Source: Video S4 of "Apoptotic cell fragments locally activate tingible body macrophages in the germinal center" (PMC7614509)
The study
The authors use intravital two-photon microscopy of mouse inguinal lymph nodes, with reporter mice, to study the macrophages that clear dead B cells in germinal centres (GCs), where they come from and how they behave.

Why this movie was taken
It is part of the basic description of dying-cell debris in the GC. A CD169-Tom mouse received Kaede SW-HEL B cells and CFP OT-II T cells and was immunised with HEL-OVA; the matching figure is from day 10. Red: tdTomato in CD169-lineage cells, including subcapsular sinus macrophages (SSM). Green: SW-HEL B cells and their fragments. Cyan: OT-II (OT2) T cells. Blue: second harmonic signal (SHG), labelled capsule. A dashed line marks the GC. The first part is labelled (A) 3D view; the matching figure also shows spot detection of fragments, picked out by size, and their tracks, so later parts may show these (unsure). Stacks were typically taken every 30 s for 30-60 min; no clock is visible in the frames supplied. Scale bar 100 µm.

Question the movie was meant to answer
Where are B cell fragments found, and do they change position over time or stay in place?

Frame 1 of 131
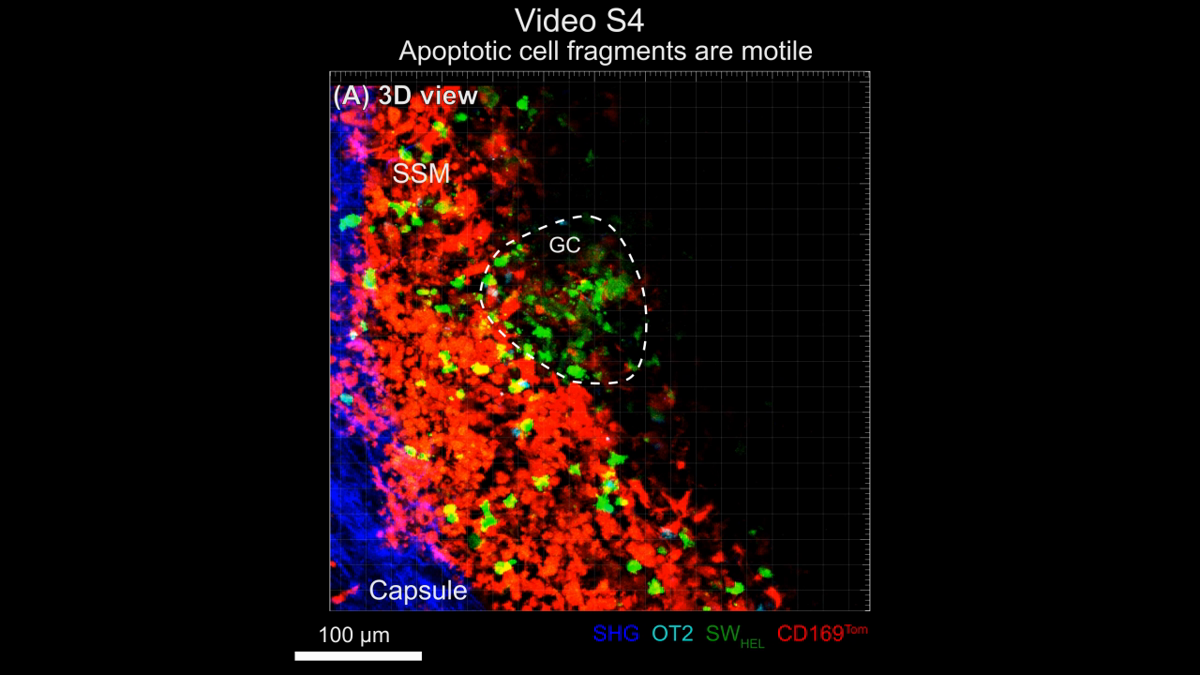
This is a lymph node follicle in an ongoing immune response, with a germinal centre (GC) lying beneath the macrophage-rich subcapsular layer. Collagen of the capsule gives the second harmonic signal; inside it, CD169-lineage cells, including subcapsular sinus macrophages that normally capture antigen from lymph, form a dense band. The GC, about 130 µm across, holds a cluster of Kaede-labelled SW-HEL B cells.

In GCs generally, B cells proliferate, mutate their receptors and compete for antigen and T cell help. Many fail and die by apoptosis, and tingible body macrophages engulf the remains, limiting the spill of self antigens. The experiment asks where that debris lies and whether it stays put.

Here the GC contains cell-sized SW-HEL bodies, probably intact B cells, among much smaller specks that are candidate apoptotic fragments, though some could be thin processes or parts of deeper cells. Dimmer, scattered CD169-lineage cells also lie within it, possibly including tingible body macrophages. Other SW-HEL B cells sit among the subcapsular macrophages, perhaps activated or memory cells; overlap there may be only depth projection, so it does not prove engulfment. OT-II T cells are sparse. One time point cannot show whether fragments move, or whether they are free or carried inside cells.

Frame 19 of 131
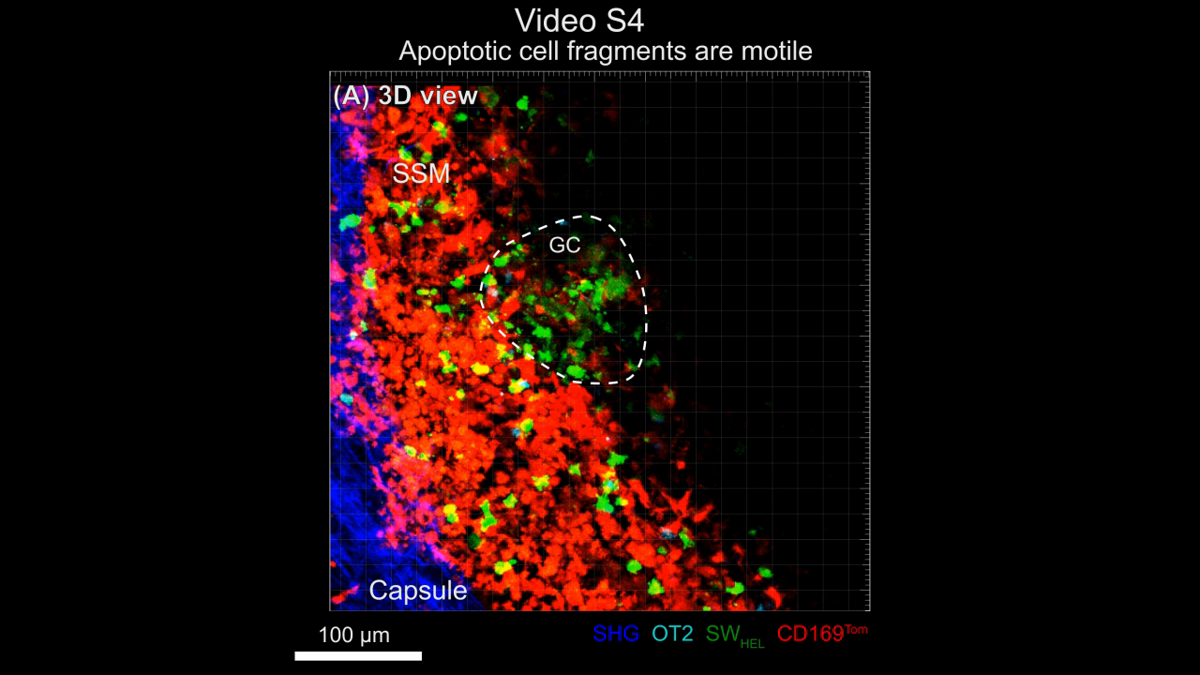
No cell or fragment visibly changes over this interval. SW-HEL B cells, the smaller specks in the GC, OT-II T cells and CD169-lineage cells all keep the same positions and outlines, both inside the GC and among the subcapsular macrophages.

This is probably a held opening view of a single time point rather than a quiet tissue. In other intravital studies, GC B cells crawl at several micrometres per minute and constantly change shape, and T cells also migrate. If each frame were a new stack 30 s apart, living lymphocytes should have shifted by cell lengths, yet even the irregular, probably crawling SW-HEL cells outside the GC keep exactly the same contours. The stillness therefore cannot be read as fragments being anchored, or as macrophages holding them in place, and whether the debris moves remains untested here.

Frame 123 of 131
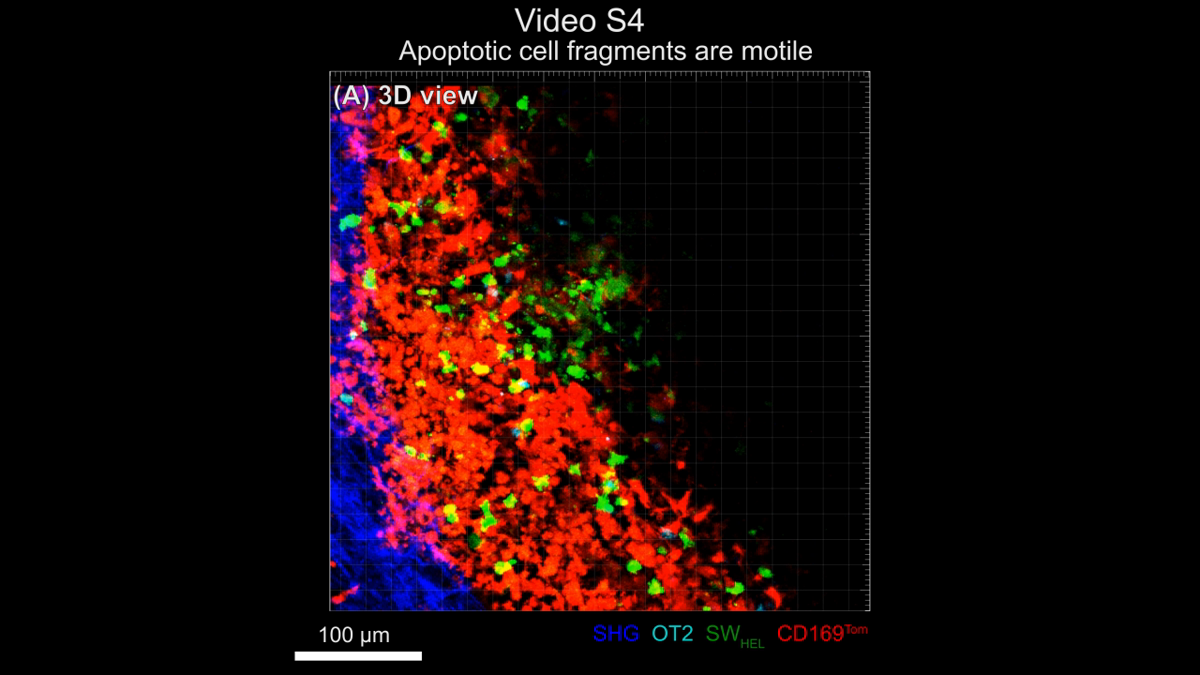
The cells again show no change: SW-HEL B cells, their smaller specks, OT-II T cells and CD169-lineage cells keep the same shapes and neighbours, with no shift at any point since the last note. The tissue is therefore held at one time point throughout, which strengthens the earlier reading. The stillness still says nothing about whether debris is stationary.

With the drawn outline gone, an elongated OT-II T cell is clearer at the GC's edge away from the macrophage band. The GC also has no sharp edge in the labelled cells: SW-HEL cells continue from it into the CD169-rich region. Some may be entering or leaving, but this view cannot show direction.

Small SW-HEL specks, under about 4 µm across, lie among larger bodies in the GC, but they are not confined to it. They are two to three times denser per area inside the outline, yet many also lie across the CD169-rich band, and in both places they roughly keep pace with the number of cell-sized bodies. Candidate debris may simply follow where B cells are, although some specks could be processes or parts of deeper cells. The title's claim that fragments are motile is not yet tested by these frames.

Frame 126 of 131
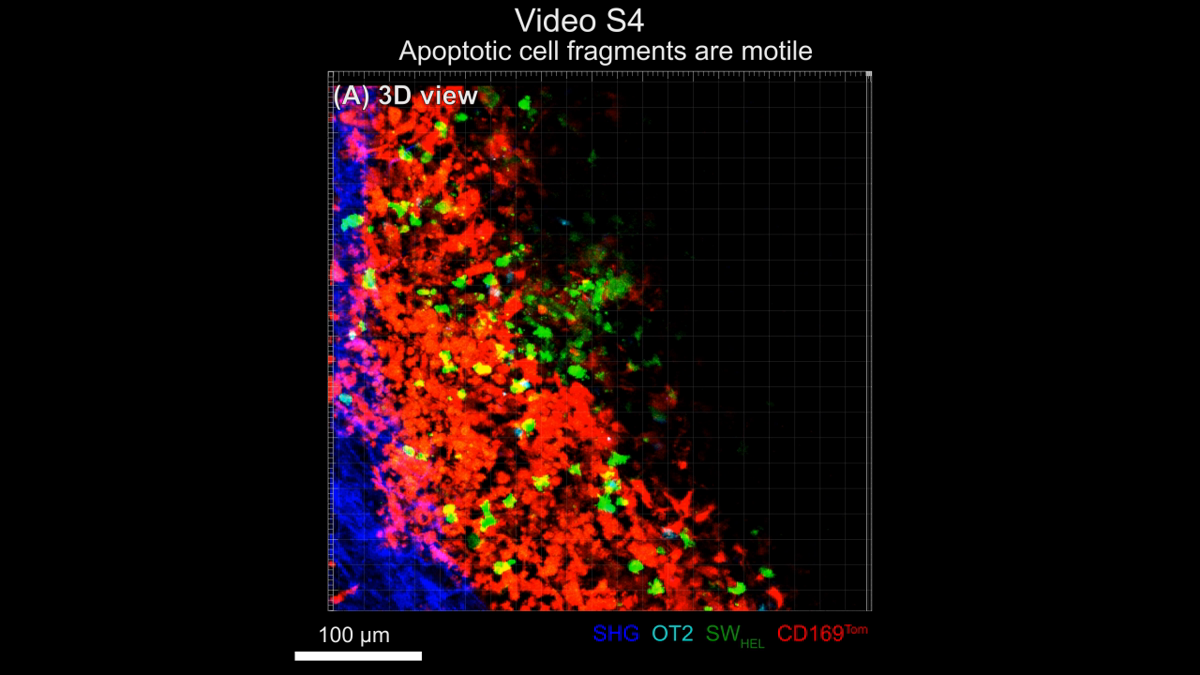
The cells still show no movement of their own. SW-HEL B cells, their small specks, OT-II T cells and CD169-lineage cells keep their shapes and neighbours, and the slight sliding between them is parallax, because the imaged volume has begun to turn. Cells slide by up to about 2 µm, all along one axis, without the independent paths or shape changes expected of crawling lymphocytes. This fits a rotating view with the tissue still at one time point.

The turn bears on anatomy instead. A small CD169-lineage body among the SW-HEL cells, on the GC side facing the macrophage band, slides about 2 µm, while SW-HEL cells drawn beside it shift by about half a micrometre, some the opposite way. It therefore lies at a different depth from them, and its apparent contact with them is projection. It could be a macrophage process or part of a tingible body macrophage, but this body gives no evidence of holding the SW-HEL material around it. Fragment motility remains untested.

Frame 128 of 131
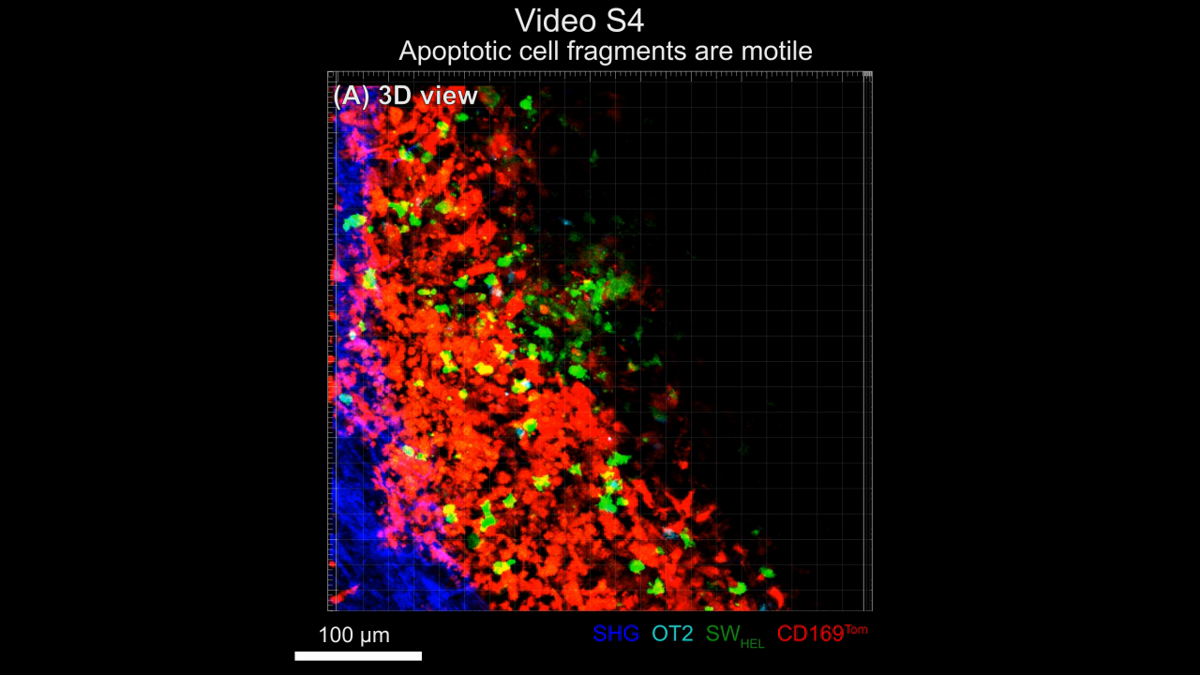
The lymph node tissue still appears to be at one time point. SW-HEL B cells, their specks, OT-II T cells and CD169-lineage cells keep their shapes and neighbours, while small shifts of up to about two micrometres fit the continued turning of the volume. Crawling lymphocytes would be expected to change outline and take independent paths, and none visibly does.

The turn adds only a little about depth. The elongated OT-II T cell near the GC slides slightly more than nearby SW-HEL cells, so it probably lies at another depth, and its closeness to them in this view is not evidence of T–B contact. CD169-lineage cells along the capsule likewise shift slightly against the collagen, so part of their overlap is probably projection rather than cells embedded in it. Candidate fragments in the GC still cannot be assigned to the inside or outside of macrophages, and their motility remains untested.

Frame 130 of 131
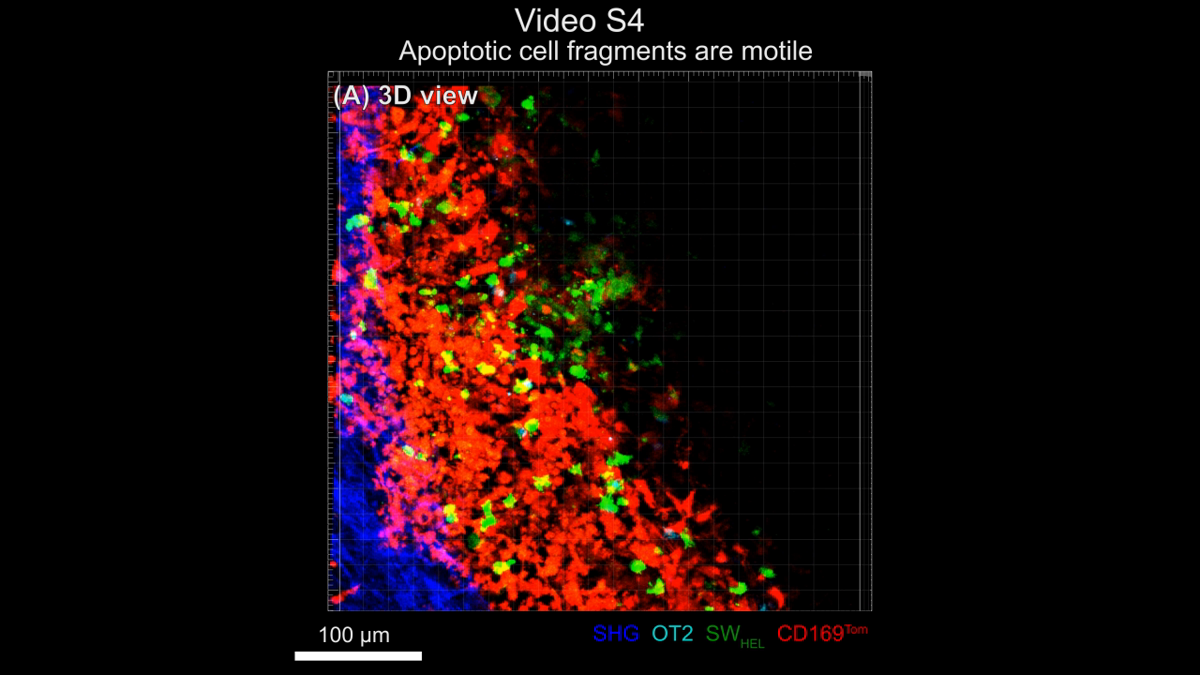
The lymph node cells still show no movement of their own. SW-HEL B cells, their small specks, OT-II T cells and CD169-lineage cells keep their outlines, and shifts of up to about 2.5 µm, all along one axis, fit the continued turn of one captured volume. Active crawling would give different directions and changing shapes.

Many SW-HEL bodies among the subcapsular macrophages keep overlapping with CD169-lineage signal through this tilt, but overlap can also be made by the turn alone. An SW-HEL body over the capsule gains CD169-lineage signal along one side as the volume turns, without changing shape, so such overlap is not evidence of uptake.

In the GC, the rounded CD169-lineage body facing the macrophage band slides nearly 2 µm, against about half a micrometre or less for the SW-HEL cells around it, so it is again at another depth. Other CD169-lineage bodies move in step with SW-HEL specks beside them; these remain candidates for tingible body macrophages near debris, though similar depth is not engulfment. These frames place candidate debris among intact-looking GC B cells, but do not test whether it moves, or whether any movement would come from carriage by macrophages.

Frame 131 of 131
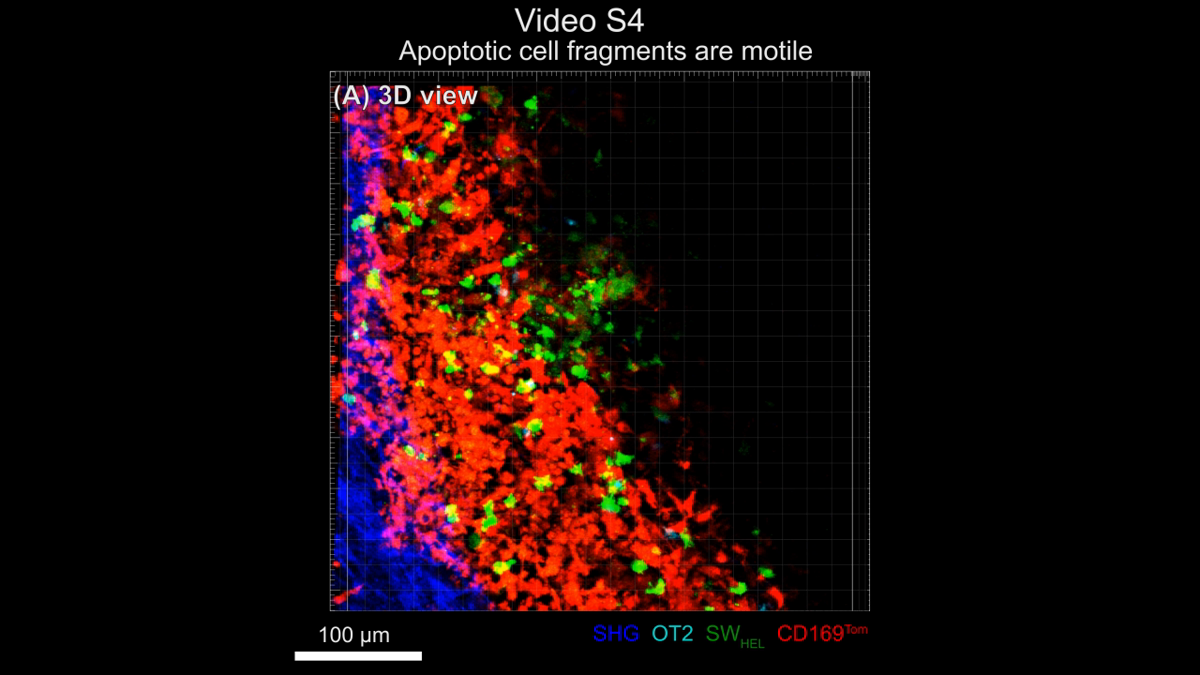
The lymph node is still at one captured time point, with the volume turning further, in a larger step, and no cell visibly crawling. SW-HEL B cells, their small specks, OT-II T cells and CD169-lineage cells keep their outlines. Cells near the upper capsule slide most, by roughly 3 to 5 µm, partly because they lie far from the turning axis; central GC B cells slide about 0 to 1 µm, and those facing the macrophage band 2 to 3 µm. Every shift runs along one axis and is set by depth and position, which fits rotation rather than migration.

The turn, now about 15° in all, separates cells in depth. The rounded CD169-lineage body in the GC and the elongated OT-II T cell at its edge lie roughly 20 to 35 µm from the depth of several nearby SW-HEL cells, so neither touches those cells. At the capsule, an SW-HEL body that looks mixed with OT-II signal is probably a B cell seen over collagen: no OT-II-like body stands out there, and a small SW-HEL cell beside it takes on the same mixed look only as collagen slides behind it. A better candidate for B–T contact lies in the CD169-rich band just outside the GC, where an OT-II body and an SW-HEL cell stay together at nearly the same depth, though nothing shows exchange of help.

Candidate fragments remain among GC B cells, with no motion of their own shown. Whether debris moves, freely or inside macrophages, needs successive time points.

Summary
In this lymph node follicle, SW-HEL B cells form a GC beneath a dense CD169-lineage band and collagen capsule. In GCs generally, B cells compete for antigen and T cell help, many die, and tingible body macrophages clear the remains. Frame 1 shows larger SW-HEL bodies, probably intact cells, mixed with small specks that are candidate fragments. Dim CD169-lineage cells lie among them, OT-II T cells are sparse, and other SW-HEL B cells and specks lie across the CD169-rich band.

From frame 1 to frame 123 the same cells keep exactly the same outlines, far too still for living lymphocytes imaged over successive stacks. The tissue then turns by about 15° up to frame 131, and every cell shifts along one axis according to its depth and its distance from the turning axis. The frames therefore almost certainly show one captured time point. With no clock, frame numbers cannot be converted into biological time, and crawling, death and engulfment were not observed.

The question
The movie answers this partly: it bears on location but not motion. Small SW-HEL specks, probably B cell fragments, lie within the GC among larger B cells, but not only there. In frame 123 specks under about 4 µm are two to three times denser per area inside the GC outline, yet about twice as many in total lie outside it, mostly across the much larger CD169-rich band. In both places they are about as numerous as larger SW-HEL bodies, so they may follow B cell density rather than mark the GC. Without a death marker, some could be thin processes or parts of deeper cells.

The turn shows that some apparent contacts are projection: a rounded CD169-lineage body in the GC lies roughly 20–35 µm from the depth of several SW-HEL cells drawn beside it. Other CD169-lineage bodies share a depth with nearby specks, which is compatible with uptake but does not show it.

Whether fragments move is not answered. The stillness in frames 1–123 is a held view, and the shifts in frames 126–131 fit rotation; the file ends before any later part. The title says fragments are motile, but these frames neither support nor contradict it.

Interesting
1. CD169-lineage cells form a band roughly 100–200 µm across, with many rounded bodies. An oblique view of the sinus layer could explain this, or the lineage label may include medullary macrophages or other cells. The breadth is clear; its cause is uncertain. Optical sections stained for CD169, F4/80, CD11b and lymphocyte markers would test it.

2. Many SW-HEL B cells, some irregular, lie in the CD169-rich region outside the GC. In other work, memory-like B cells leaving the GC enter the subcapsular sinus and some take antigen from its macrophages [PMC9072412], and SW-HEL memory B cells sit close to these macrophages later in the response [PMC6105623]. Here they could be such cells, plasmablasts or activated B cells; their identity and macrophage contact are guesses. Tracking photoconverted GC Kaede cells, with CD38, GL7 and CD138 staining, would test origin and fate.

3. In the CD169-rich band just outside the GC, an OT-II body and an SW-HEL cell stay side by side through the turn (frames 123–131), within about 5 µm of the same depth. It could be a B–T pair or a chance neighbour. A similar-looking mixed body at the capsule is probably just an SW-HEL cell over collagen. Confidence is moderate that the two are close, low that they interact. Time-lapse of contact duration and calcium reporters in the T cells would test it.

